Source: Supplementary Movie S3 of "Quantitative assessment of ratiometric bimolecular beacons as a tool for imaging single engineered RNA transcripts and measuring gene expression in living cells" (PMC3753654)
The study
The authors test ratiometric bimolecular beacons (RBMBs), hairpin oligonucleotide probes whose reporter dye is quenched until the loop hybridizes to a complementary RNA. Probes are put into cultured cells by microporation (electrical pulses).

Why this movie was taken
If it is S3, RNA carrying a small number of RBMB binding sites was made in vitro, hybridized with RBMBs and microporated into human HT1080 fibrosarcoma cells, filmed live 1-3 h later. S1 and S2 instead show HT1080 or CHO cells expressing GFP RNA with 96 binding sites. Single grey panel, presumably the far-red reporter dye (CF640R); brighter means more reporter signal. No nuclear or membrane marker is shown. Wide-field streaming of what appears to be one focal plane, so objects can leave focus. 71 frames; printed clock 0 to 19.88 s, about 0.28 s per frame. Scale bar 5 µm. The coloured bar at lower right indicates time.

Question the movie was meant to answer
What reporter signal can be seen in the living cell, and how does its position and brightness change over time?

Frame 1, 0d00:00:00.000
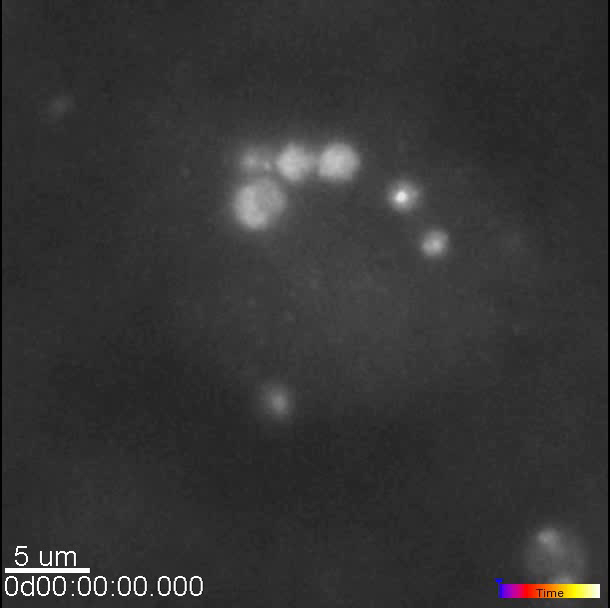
This is probably an HT1080 cell that received, by microporation, in vitro-made RNA already paired with RBMBs, hairpin probes whose reporter dye stays quenched until the loop pairs with target RNA. The paper's two companion movies show fields of cells, several carrying many compact dots, as expected for expressed RNA with 96 binding sites; this cell has very few. Base pairing opens the hairpin and separates dye from quencher, so an RNA holding several open probes should appear as a diffraction-limited spot that diffuses, is carried by motors or stays tethered. The streaming asks whether such RNAs can be followed in living cytoplasm.

At the start, most of the reporter signal sits in round bodies about 1.5 to 3 µm across, arranged in an arc beside a large, faintly glowing region, with others further away. They are far too large to be single RNAs. They are probably vesicles that hold probe; beacons taken up by endocytosis are known to collect in late endosomes and lysosomes [PMC7702005], but microporation is meant to bypass that route, so probe aggregates or autofluorescent material could look similar. Their contents are uneven: one has a compact bright core and the largest has a dimmer sector. Brightness there need not mean hybridization, since damaged or non-specifically opened probes also fluoresce.

Within the faint region, tiny specks barely rise above the haze; these are the better candidates for RNA-bound probes, but one frame cannot separate them from noise. The arc may be perinuclear, with the nucleus inside it, but no marker confirms that.

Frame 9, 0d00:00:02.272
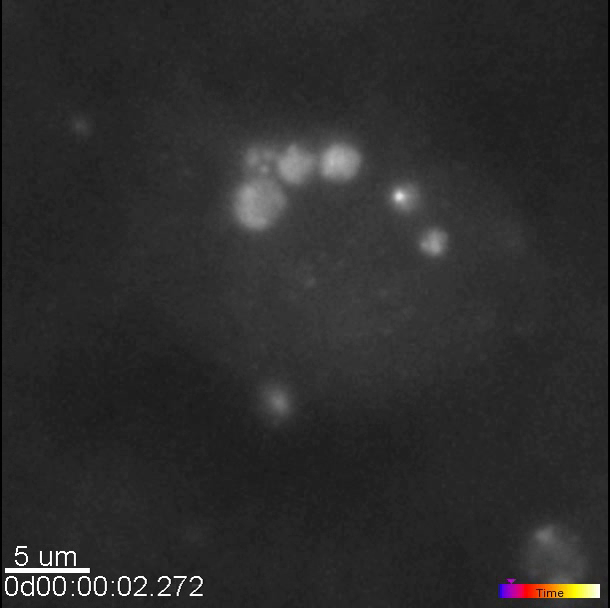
Inside some bright bodies the probe-bearing contents rearrange while the bodies hold their places in the arc, which favours fluid-filled vesicles over solid aggregates. The compact core ends up farther off-centre in its fainter surround, and the faint member of the group resolves into several small spots. The largest body keeps its dim sector, so its contents do not mix within 2 s. Probably the lumenal material or clustered small vesicles are jostling thermally, although slight focus drift could contribute.

The faint, isolated spot far outside the arc behaves differently. It gets about 1.5 µm away in 1.7 s by irregular steps, then turns. Such a halting path suits a freely diffusing particle at least as well as motor transport of a vesicle, and the particle could even be outside the cell, whose edge is unmarked.

Within the faint region, one speck now persists for the whole interval almost in place, so it is not noise, and at least three fainter ones hold their places when the interval is averaged. Such confinement suggests tethered or crowded probe-bearing complexes, though their RNA content is unproven. Another speck visible at the start is lost within a second, perhaps by leaving focus.

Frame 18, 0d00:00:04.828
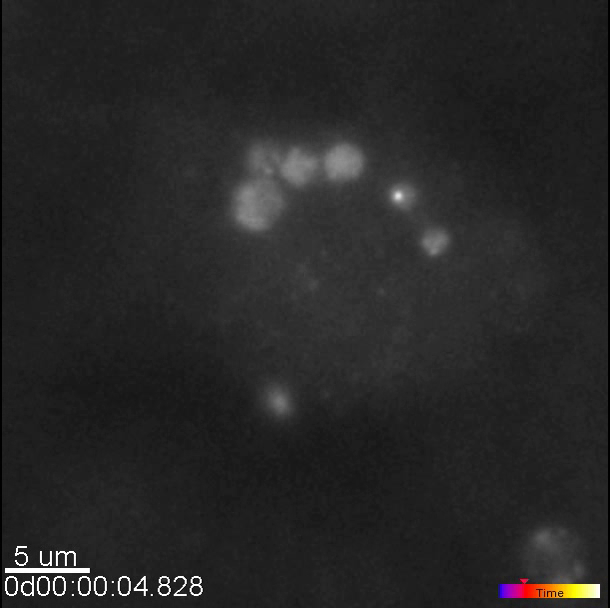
The arc bodies are still jostling independently rather than being carried anywhere. Two neighbours shift about 0.2 to 0.3 µm one way while the compact core moves slightly the other way, so stage drift cannot explain all of it. The bright core stays to one side of its fainter surround, and in the distant cluster a compact spot emerges from the blur, by moving or by coming into focus. This fits crowded vesicles held loosely in cytoplasm, though nothing shows their membranes.

The isolated outlying spot covers roughly another 1.5 µm in the first 1.7 s, slightly nearer the arc, then fades from view by about 4.5 s. Over its whole visible life its step directions are nearly uncorrelated and its mean squared displacement grows roughly in proportion to time, at about 0.2 µm²/s, which fits free diffusion better than a steady motor run. It probably left the focal plane, since bleaching would not be expected to single it out.

In the faint region, the confined speck persists. A second speck about 4 µm from it is traceable from about 2.6 s onward, nearly stationary, and a dimmer one stays about 1.0 to 1.2 µm from the first. These strengthen the case for slow, tethered or crowded probe complexes, since small free probes would blur into the haze. None proves hybridization to RNA.

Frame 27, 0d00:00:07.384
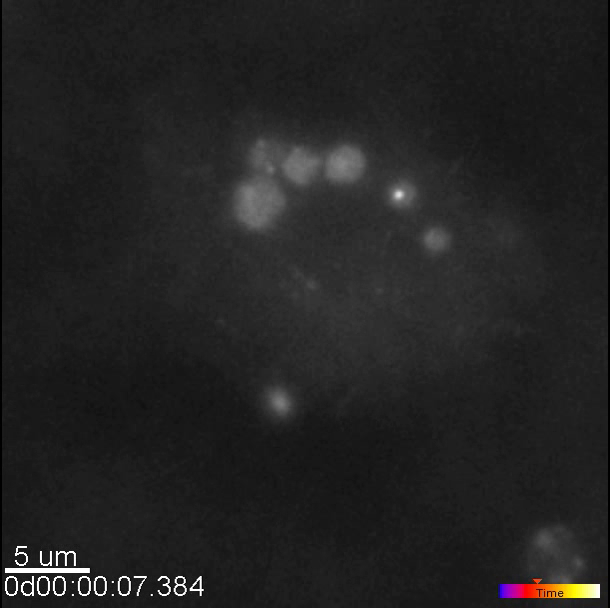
The probe-bearing specks in the faint region stay slow. The partner of the first speck is now plain, about 1 to 1.1 µm from it, and the third stays about 4 µm away. Over 2.6 s two of them shift only 0.1 to 0.15 µm and the partner about 0.3 µm. That does not argue against RNA: in HeLa cells, microporated beacons on single mRNAs show mean diffusion near 0.02 to 0.04 µm²/s in cytoplasm and 0.002 to 0.004 µm²/s in the nucleus, with many immobile [PMC5431543], which predicts roughly 0.5 and 0.15 µm in this time. The slowest specks therefore match nuclear, tethered or trapped complexes, and small organelles remain possible. The paired specks stay side by side without merging. Their RNA content is still unproven.

In the arc, the smallest body loses about a third of its brightness, far more than its large neighbour, loses its uneven interior and ends up rounder. Lumenal mixing or a small tilt out of focus could explain this; bleaching alone would not smooth its contents. The compact core moves slightly toward the centre of its fainter surround, again suggesting mobile contents, and the bodies otherwise hold position. The outlying traveller does not visibly return.

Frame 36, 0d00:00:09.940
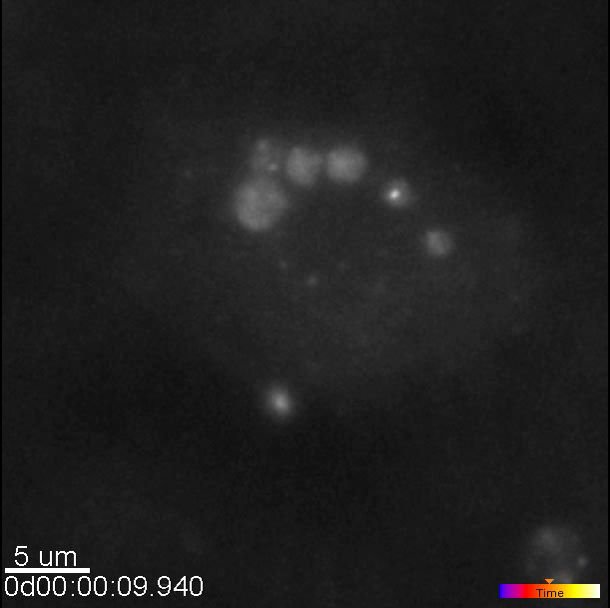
The paired probe-bearing specks now part, so they are independent particles rather than one rigid complex. They stay about 1.2 µm apart until roughly 8.5 s, then one moves off while its companion barely shifts, widening the gap to nearly 2 µm by 9.9 s. Covering about 0.6 µm in 1.5 s is within reach of diffusion at the rates reported for beacon-bound cytoplasmic mRNA, and motor carriage is also possible; one short step cannot separate them. The companion stays confined, probably tethered or trapped, so mobility differs within one small region. The third speck loses about half its brightness but remains within about 0.2 µm of its place, so it is still the same particle. The RNA content of all three remains unproven.

In the arc, the smallest body shifts about 0.2 µm and the core-bearing body moves by a similar amount in the opposite direction, which rules out common drift and supports loosely held vesicles. From about 8.2 s the largest body bulges on the side facing the faint region, most sharply at 9.1 s, and is round again by 9.7 s, as if its boundary were briefly deformed or a small vesicle passed against it. The smallest body's interior becomes uneven again, so its earlier smoothing was reversible. The bright body across the faint region sharpens and gains brightness while the arc bodies fade, which is best explained by its moving into focus.

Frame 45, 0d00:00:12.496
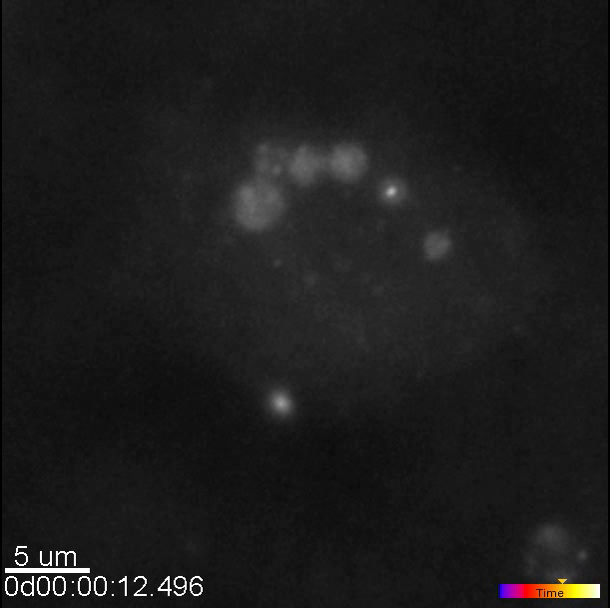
The probe-bearing speck that left its partner has slowed to a crawl. It creeps only about 0.3 to 0.4 µm farther out in 2.6 s, having covered nearly twice that in about half the time. This pause weakens sustained motor transport and fits slow, hindered diffusion in crowded cytoplasm or nucleoplasm, although brief motor steps with pauses remain possible.

Its companion barely shifts but loses about a third of its brightness rather abruptly near 11.5 s and then levels off, while the mobile speck stays compact. A step followed by a plateau is what bleaching of one of a few dyes would give, which would suit a complex carrying few probes; a small change of depth remains possible. The third speck, about 4 µm from the companion, is still there within about 0.1 µm of its place, faint but steady, so it is tethered or trapped rather than newly arrived.

In the arc, the largest body and its neighbours shift slightly apart while their bright contents persist. Hybridization, by contrast, cannot be inferred from these slow tracks alone.

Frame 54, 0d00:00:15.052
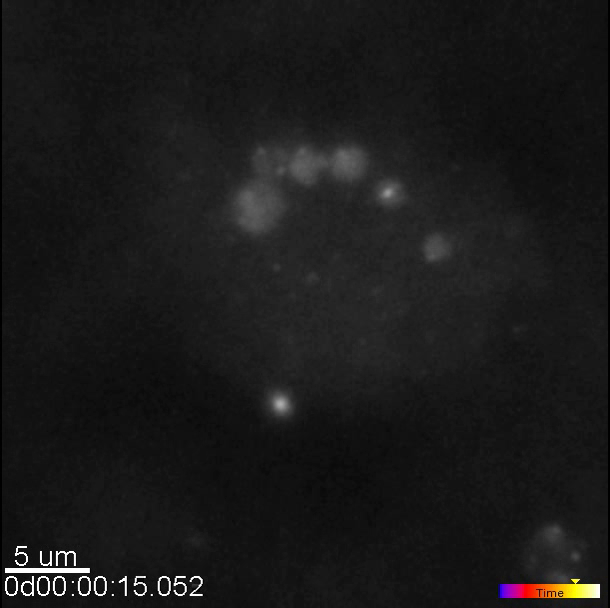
The mobile probe-bearing speck changes direction and makes no net progress away from its former partner. It creeps outward until about 13.1 s, widening the gap to nearly 2.4 µm, moves about 0.3 µm another way by 14.2 s, then slows to a near stall with the gap near 2.1 µm. Such a turn without a sustained run favours hindered diffusion or loose tethering over steady motor transport. The companion stays confined; its brightness flickers but stays on average at its reduced level, so a true recovery cannot be claimed. The third speck holds its place about 4 µm away, faint but traceable throughout.

In the arc, the bright core stretches from a compact spot into an uneven, elongated one while its surround persists. It may be several closely packed deposits or small vesicles rearranging, although tilt or defocus could contribute. The body across the faint region continues to sharpen and brighten, against the general dimming, as it would on coming into focus. In the distant cluster, one small spot shifts about 0.4 µm toward its neighbours, consistent with jostling vesicles. None of this distinguishes RNA-bound probes from trapped or damaged ones.

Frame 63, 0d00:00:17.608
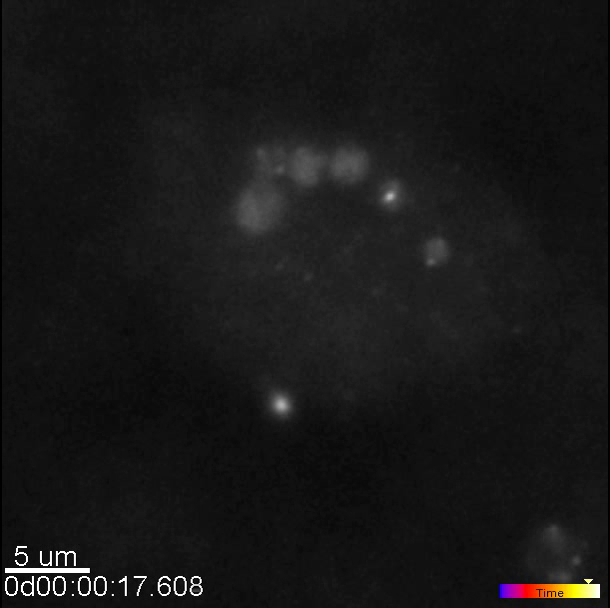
The smallest arc body now shows structure inside or against it: from about 16.5 s a compact probe-bearing spot stands out at its rim and stays there to the end. This may be a dense deposit in the lumen or a small vesicle docked outside; the spot could have moved to the rim or simply come into focus. The body itself shifts about 0.2 µm while the bright body across the faint region stays put, so stage drift does not explain it. In its neighbour, the stretched core brightens and partly tightens again, so that elongation was at least partly reversible, as expected for mobile contents or slight changes in tilt or focus.

The two paired probe specks partly close their gap, from about 2.1 to 1.8 µm, each moving roughly 0.2 µm. This return further favours confined, hindered motion over directed transport. The third speck, about 4 µm from the companion, still holds its place. RNA binding remains unproven for all three.

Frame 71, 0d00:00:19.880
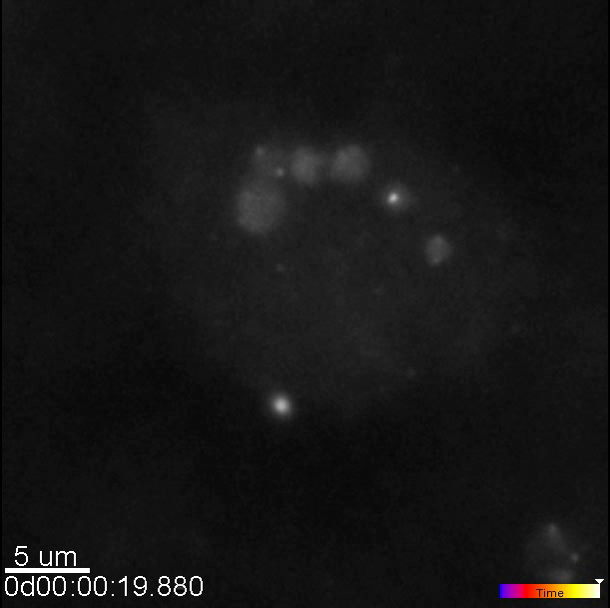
The confined companion of the paired probe specks drops out of sight within about 0.6 s of the interval's start and is not seen again. This is its second abrupt loss, after the partial one near 11.5 s with a plateau between, so bleaching of its last dye or dyes is somewhat likelier than a step out of focus, though one trace cannot settle it. Its partner stays within about 0.2 µm to the end, again behaving as a hindered or tethered particle.

In the arc, the rim spot on the smallest body weakens over about a second and is gone by the end, so it was not a lasting deposit in view. The core-bearing body shifts about 0.25 µm and its core becomes more compact, while the bright body across the faint region stays put, ruling out common drift.

Over these 20 s, then, most reporter signal stays in jostling, probably vesicular bodies, with about half a dozen dim, slow specks outside them, most nearly fixed in place. Whether those specks are RNA-bound probes remains unproven.

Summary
RBMBs are built to stay quenched until base pairing with RNA opens the hairpin, so the design predicts diffusing spots of probe-carrying RNA. Here, most reporter signal instead sits throughout in round bodies 1.5 to 3 µm across, too large to be single RNAs and probably endosomes or lysosomes holding probe. Some of their contents rearrange within 2 s, and they jostle independently. Slower shifts add up: two arc bodies move about 0.7 µm one way while the core-bearing body moves the opposite way until about 15 s, then partly returns.

An isolated spot wanders at about 0.2 µm²/s, as a diffusing particle would, until about 4.5 s, then disappears. Outside the bodies, about half a dozen dim specks persist within a faintly glowing region. Most stay within a few tenths of a micrometre (about 0.001 µm²/s); one is more mobile (about 0.02 µm²/s). It leaves its neighbour between about 8.5 and 9.9 s, reaches about 2.4 µm by 13 s, then partly returns. The neighbour vanishes near 17.9 s. Most large bodies lose about 60% of their brightness over 20 s, probably mainly through bleaching. The background dims everywhere, but the faint region's excess over its surroundings falls only about a fifth. The body across the faint region instead becomes sharper and brighter.

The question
Partly answered. The movie clearly shows where reporter signal is: large, nearly stationary bodies (0 to 19.88 s), diffuse haze, and sparse specks (plain at 9.94 and 15.05 s; only one of the pair at 19.88 s). Position changes little: jostling and slow submicrometre shifts in the bodies, hindered wandering in the specks, and one early micrometre-scale wanderer. Brightness mostly falls, consistent with bleaching, with defocus adding reversible changes.

It does not show that any speck is RNA. Their slowness is compatible with RNA: beacon-bound mRNAs in HeLa cells average 0.02 to 0.04 µm²/s in cytoplasm and 0.002 to 0.004 in the nucleus, with many immobile [PMC5431543]. Their dimness suits few probes per RNA; the companion movies, which match the 96-site experiments, show many more dots in several cells. Free complexes, degraded probes or small vesicles remain possible. Without a nuclear marker or a no-target control, compartment and hybridization stay open.

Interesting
1. The core-bearing body keeps a bright core while its surround and neighbours dim. Bound or aggregated probe may sit inside a vesicle of dilute probe. The contrast is clear; its cause is uncertain. LysoTracker or LAMP1 co-imaging, with photobleaching recovery of core and surround, would test it.

2. The body across the faint region doubles its peak brightness, and gains about a fifth in total, while others fade. It probably comes into focus, since its width shrinks from about 1.5 to 1.0 µm; local probe dequenching is less likely. Moderately sure. Rapid z-stacks with the RBMB reference dye would separate the two.

3. The confined member of the pair loses about a third of its signal near 11.5 s, holds a plateau, then falls to background near 17.9 s. Bleaching of a few dyes one after another would explain this and would suit an RNA with few binding sites; changes in depth are an alternative. One noisy trace, so tentative. Step-counting many specks against RNA with known site numbers, plus fixed-cell FISH, would test it. Meanwhile a third speck stays traceable from about 2.6 s to the end, moving only about 0.3 µm, perhaps anchored to cytoskeleton, membrane or chromatin; a nuclear stain and cytoskeletal drugs would test that.

